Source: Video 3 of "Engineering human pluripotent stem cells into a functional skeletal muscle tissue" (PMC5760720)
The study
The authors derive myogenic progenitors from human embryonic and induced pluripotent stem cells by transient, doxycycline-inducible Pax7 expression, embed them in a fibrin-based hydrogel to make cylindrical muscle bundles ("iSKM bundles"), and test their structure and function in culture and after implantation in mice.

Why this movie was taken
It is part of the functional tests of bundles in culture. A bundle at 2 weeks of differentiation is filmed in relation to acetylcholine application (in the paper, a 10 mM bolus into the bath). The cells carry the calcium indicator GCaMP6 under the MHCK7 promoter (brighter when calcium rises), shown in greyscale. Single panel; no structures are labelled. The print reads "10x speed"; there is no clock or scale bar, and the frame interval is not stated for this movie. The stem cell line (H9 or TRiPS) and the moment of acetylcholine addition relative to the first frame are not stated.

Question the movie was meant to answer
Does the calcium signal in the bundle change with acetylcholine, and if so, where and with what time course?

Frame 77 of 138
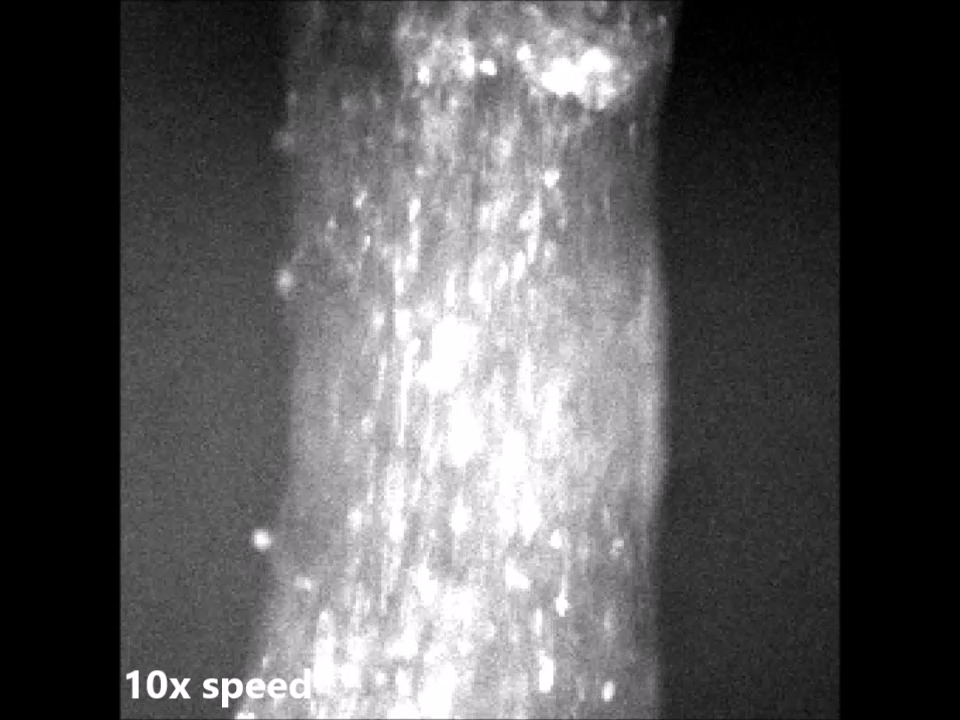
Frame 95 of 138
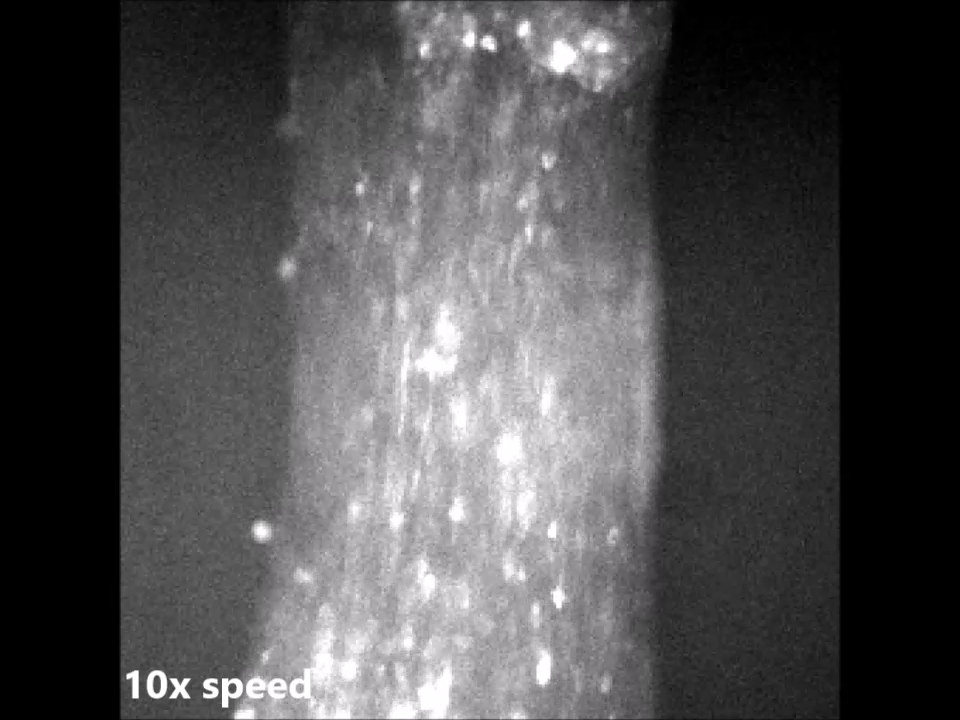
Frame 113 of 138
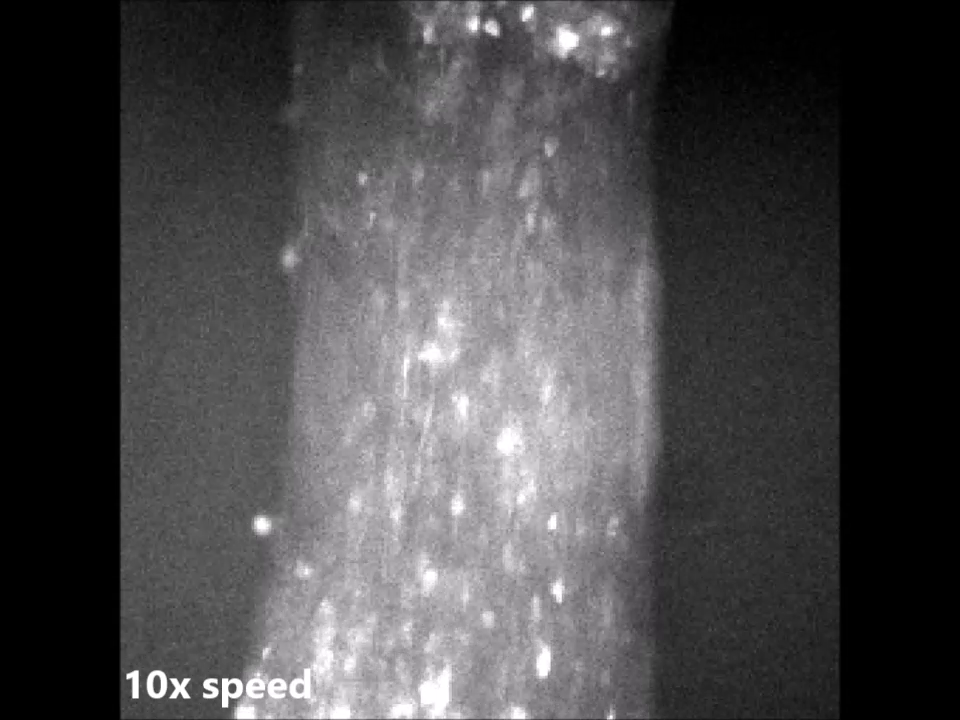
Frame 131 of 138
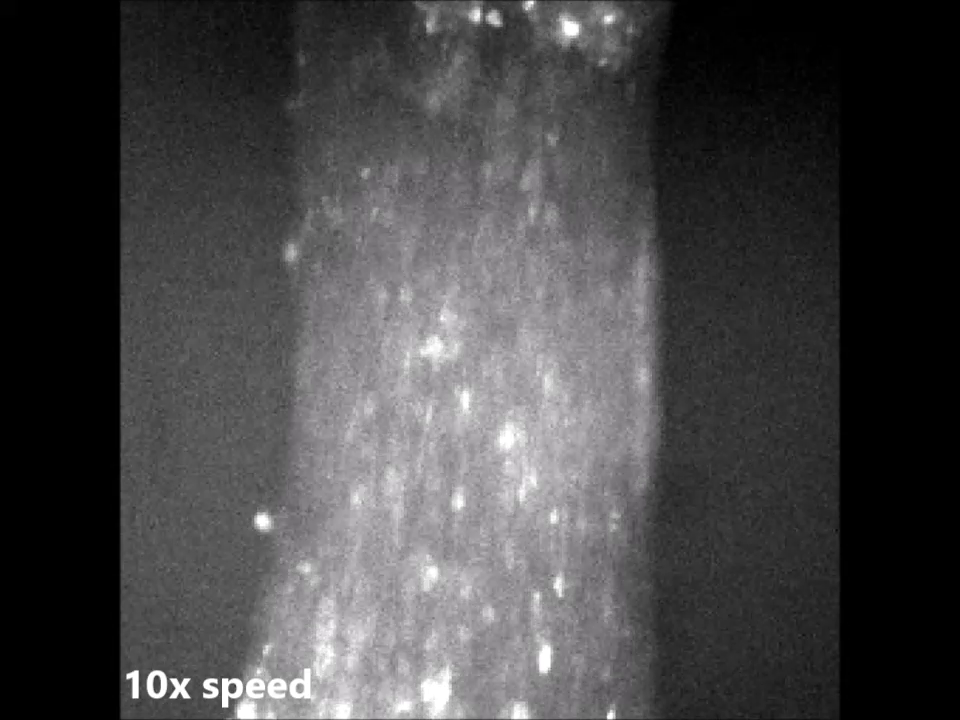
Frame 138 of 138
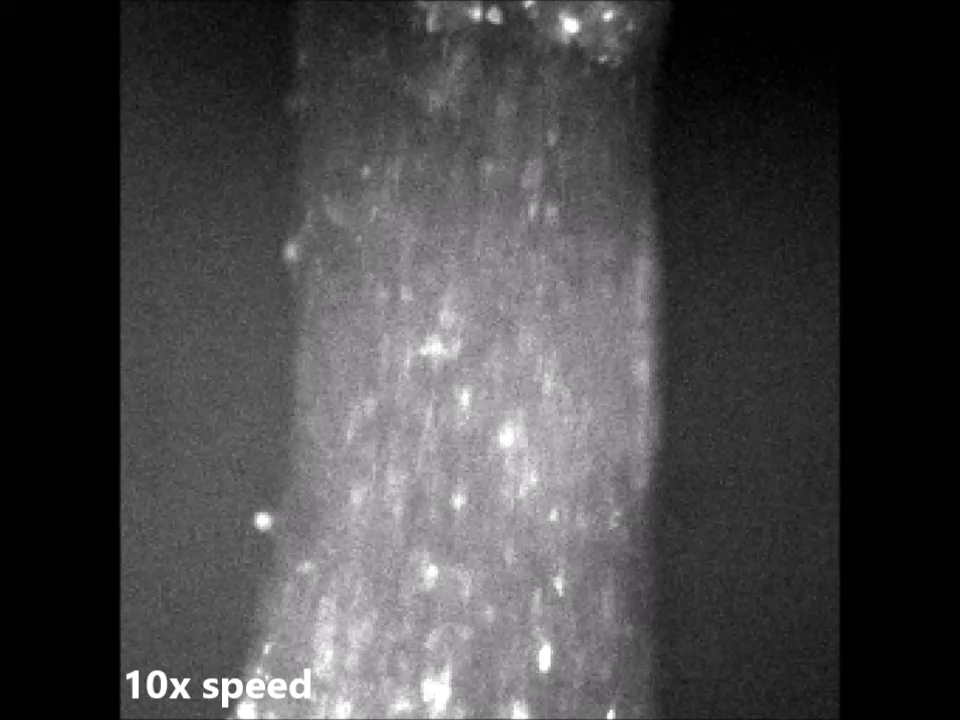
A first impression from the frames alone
Focal calcium hot spots outlast the general recovery and might be overload at receptor clusters. Frames: as the diffuse GCaMP6 signal falls, many compact or short axial spots remain bright, far more than in frame 1, and most are still visible at the end. Some lie over faint patches already present at the start. Knowledge: prolonged excess cholinergic drive can cause focal calcium overload near endplates, as in slow-channel or anticholinesterase myopathy, and aneural myotubes can form receptor clusters. Inference: a very high acetylcholine dose may leave local calcium overload or contraction knots at such clusters. Simpler options are unfused or damaged cells, high reporter expression, or a focus change after contraction.

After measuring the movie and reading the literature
Bright spots after acetylcholine also follow electrical stimulation
The small bright spots left in one lab-grown human muscle bundle as its acetylcholine-triggered calcium signal fades are real, but most (96 of 105) sit where the tissue was already slightly brighter beforehand, and similar spots appear after electrical stimulation, so they do not by themselves point to calcium damage at receptors.

The tests that would decide the cause cannot be run on these films: there is no receptor label, reference channel or viability dye, no second acetylcholine film, and no electrical recording long enough to match the late acetylcholine frames. What follows concerns one bundle and one application.

When the bundle is flooded with acetylcholine its calcium glow saturates the display and then fades, and many short bright spots stand out. They are there: 105 in frames 134-138 against 44 in frames 1-2, strong ones 34 against 8. They seem to emerge near frame 71 largely because up to 32% of the frame was saturated before.

Most are not new. After registration, checked against a flipped image, 96 of 105 late spots lie where the tissue was already brighter than a typical point. The precursors are faint: only 20% exceed the 95th percentile of nearby points. Most spots (79%) also gained more than their surroundings, so a fixed pattern is not the whole story. Nor is clear outlasting shown. Spots chosen at the end look persistent (0.98 kept against 0.63 for the surrounding elevation), spots chosen at frame 91 hardly differ from it (0.46 against 0.42), and those chosen midway lag modestly (0.69 against 0.52).

The useful control is in the same paper. Movie 2 shows a bundle under 20 Hz stimulation without acetylcholine. Spots there rise from 70 to 148, strong ones from 15 to 55, and contrast doubles (images). They lag their surroundings too (0.74 against 0.58 when chosen at the start). The map resembles the ordinary 1 Hz twitch map of that bundle (0.59, null 0.075). Monolayer myotubes behave likewise, but the two implant films do not show a rise. The first reader named equal appearance after electrical stimulation as a refutation; within the short time filmed, it is met.

My reading is heterogeneity (about 80%): cells with more indicator, better focus or slower calcium clearance remain above a fading haze. Which one is inferred; the rise in contrast suggests that clearance matters in some. Receptor patches exist in these bundles, but nothing places the spots on them.

The paper attributes the slow decline to dilution and averages over the bundle. Its trace is still about one third of peak at 60 s, and its electrical images already show similar speckle. The nearest opened paper, on primary human bundles with the same assay, describes no spots in the passages I read. What is left as new is a minor description. Low interest.

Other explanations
1. Focal calcium overload or contraction knots at receptor clusters: about 4%. The deciding test (bungarotoxin on the same bundle) cannot be run. For: receptor patches exist at 2 weeks, dose is 10 mM, contrast rises beyond baseline, and mid-chosen spots lag (0.69 against 0.52). Against: similar or stronger spots and lag after electrical stimulation, and precursors for 96 of 105. Patches are thin streaks, about 1-1.5 by 10-15 µm by my reading of the bar; spots are about 22 x 13.5 px (n = 44), roughly 19 x 12 µm if the Fig. 4d scale applies (inferred). Widefield blur and calcium spread make size a weak argument.
2. Incomplete recovery with dilute acetylcholine still present: very likely for the overall late signal. Fig. 4e is still at about one third of peak at 60 s. It does not by itself make spots.
3. Damaged or dead cells with steady high calcium: possible for a minority, such as the few objects already bright in frame 1; not separable from high expression. About 10% as the main cause.
4. Focus change after contraction: about 5% as main cause. Bead size is unchanged and the field re-registers; depth inside the bundle is untested.
5. Saturation artefact: explains why spots seem to emerge at f60-71, not why they outnumber those in frame 1.

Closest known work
Nearest opened: PMC4337710 (passages), same laboratory, primary human myobundles with MHCK7-GCaMP6 and an acetylcholine bolus (text 10 mM, legend 100 mM); tubocurarine blocks the acetylcholine but not the electrical response. Same assay at bundle level; no focal analysis in the passages read, and its videos were not viewed. Left as new: only a description of late spots, in one movie, of an ordinary kind.
PMC6516829 (passages opened): 3D human muscle with GCaMP6 and 10 µM acetylcholine; a 2D fibre breaks after acetylcholine; no late spots described in those passages.
PMC11222430 (passages opened): hiPSC myotubes, Fluo-4, 500 nM acetylcholine and receptor-cluster shape; persistent calcium is not mapped to clusters in the passages read.
PMC9361872 (abstract opening only): 'calcium bombs' at mouse junctions under an acetylcholinesterase inhibitor; innervated adult muscle with nerve stimulation.
PMC6801167, PMC7956382 (abstract openings only): slow-channel receptors, context only.

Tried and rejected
The first decay test chose spots at frame 138 and suggested they barely fade (0.98 of frame-96 excess against 0.64 of surrounding elevation; excess-to-surround ratio rising from 0.086 at f72 to 0.245 at f138, partly through saturation). Choosing spots at f91 and f112 removed much of that, so it was largely selection bias, though a modest lag remains. Threshold DoG>5 counts mostly noise (410 at f1, 368 at f138). The bundle-edge measure of Movie 3 failed; the size scale rests on Movie 2 and Fig. 4d and is approximate. Movie 5 moves and blurs, so it is a weak test.

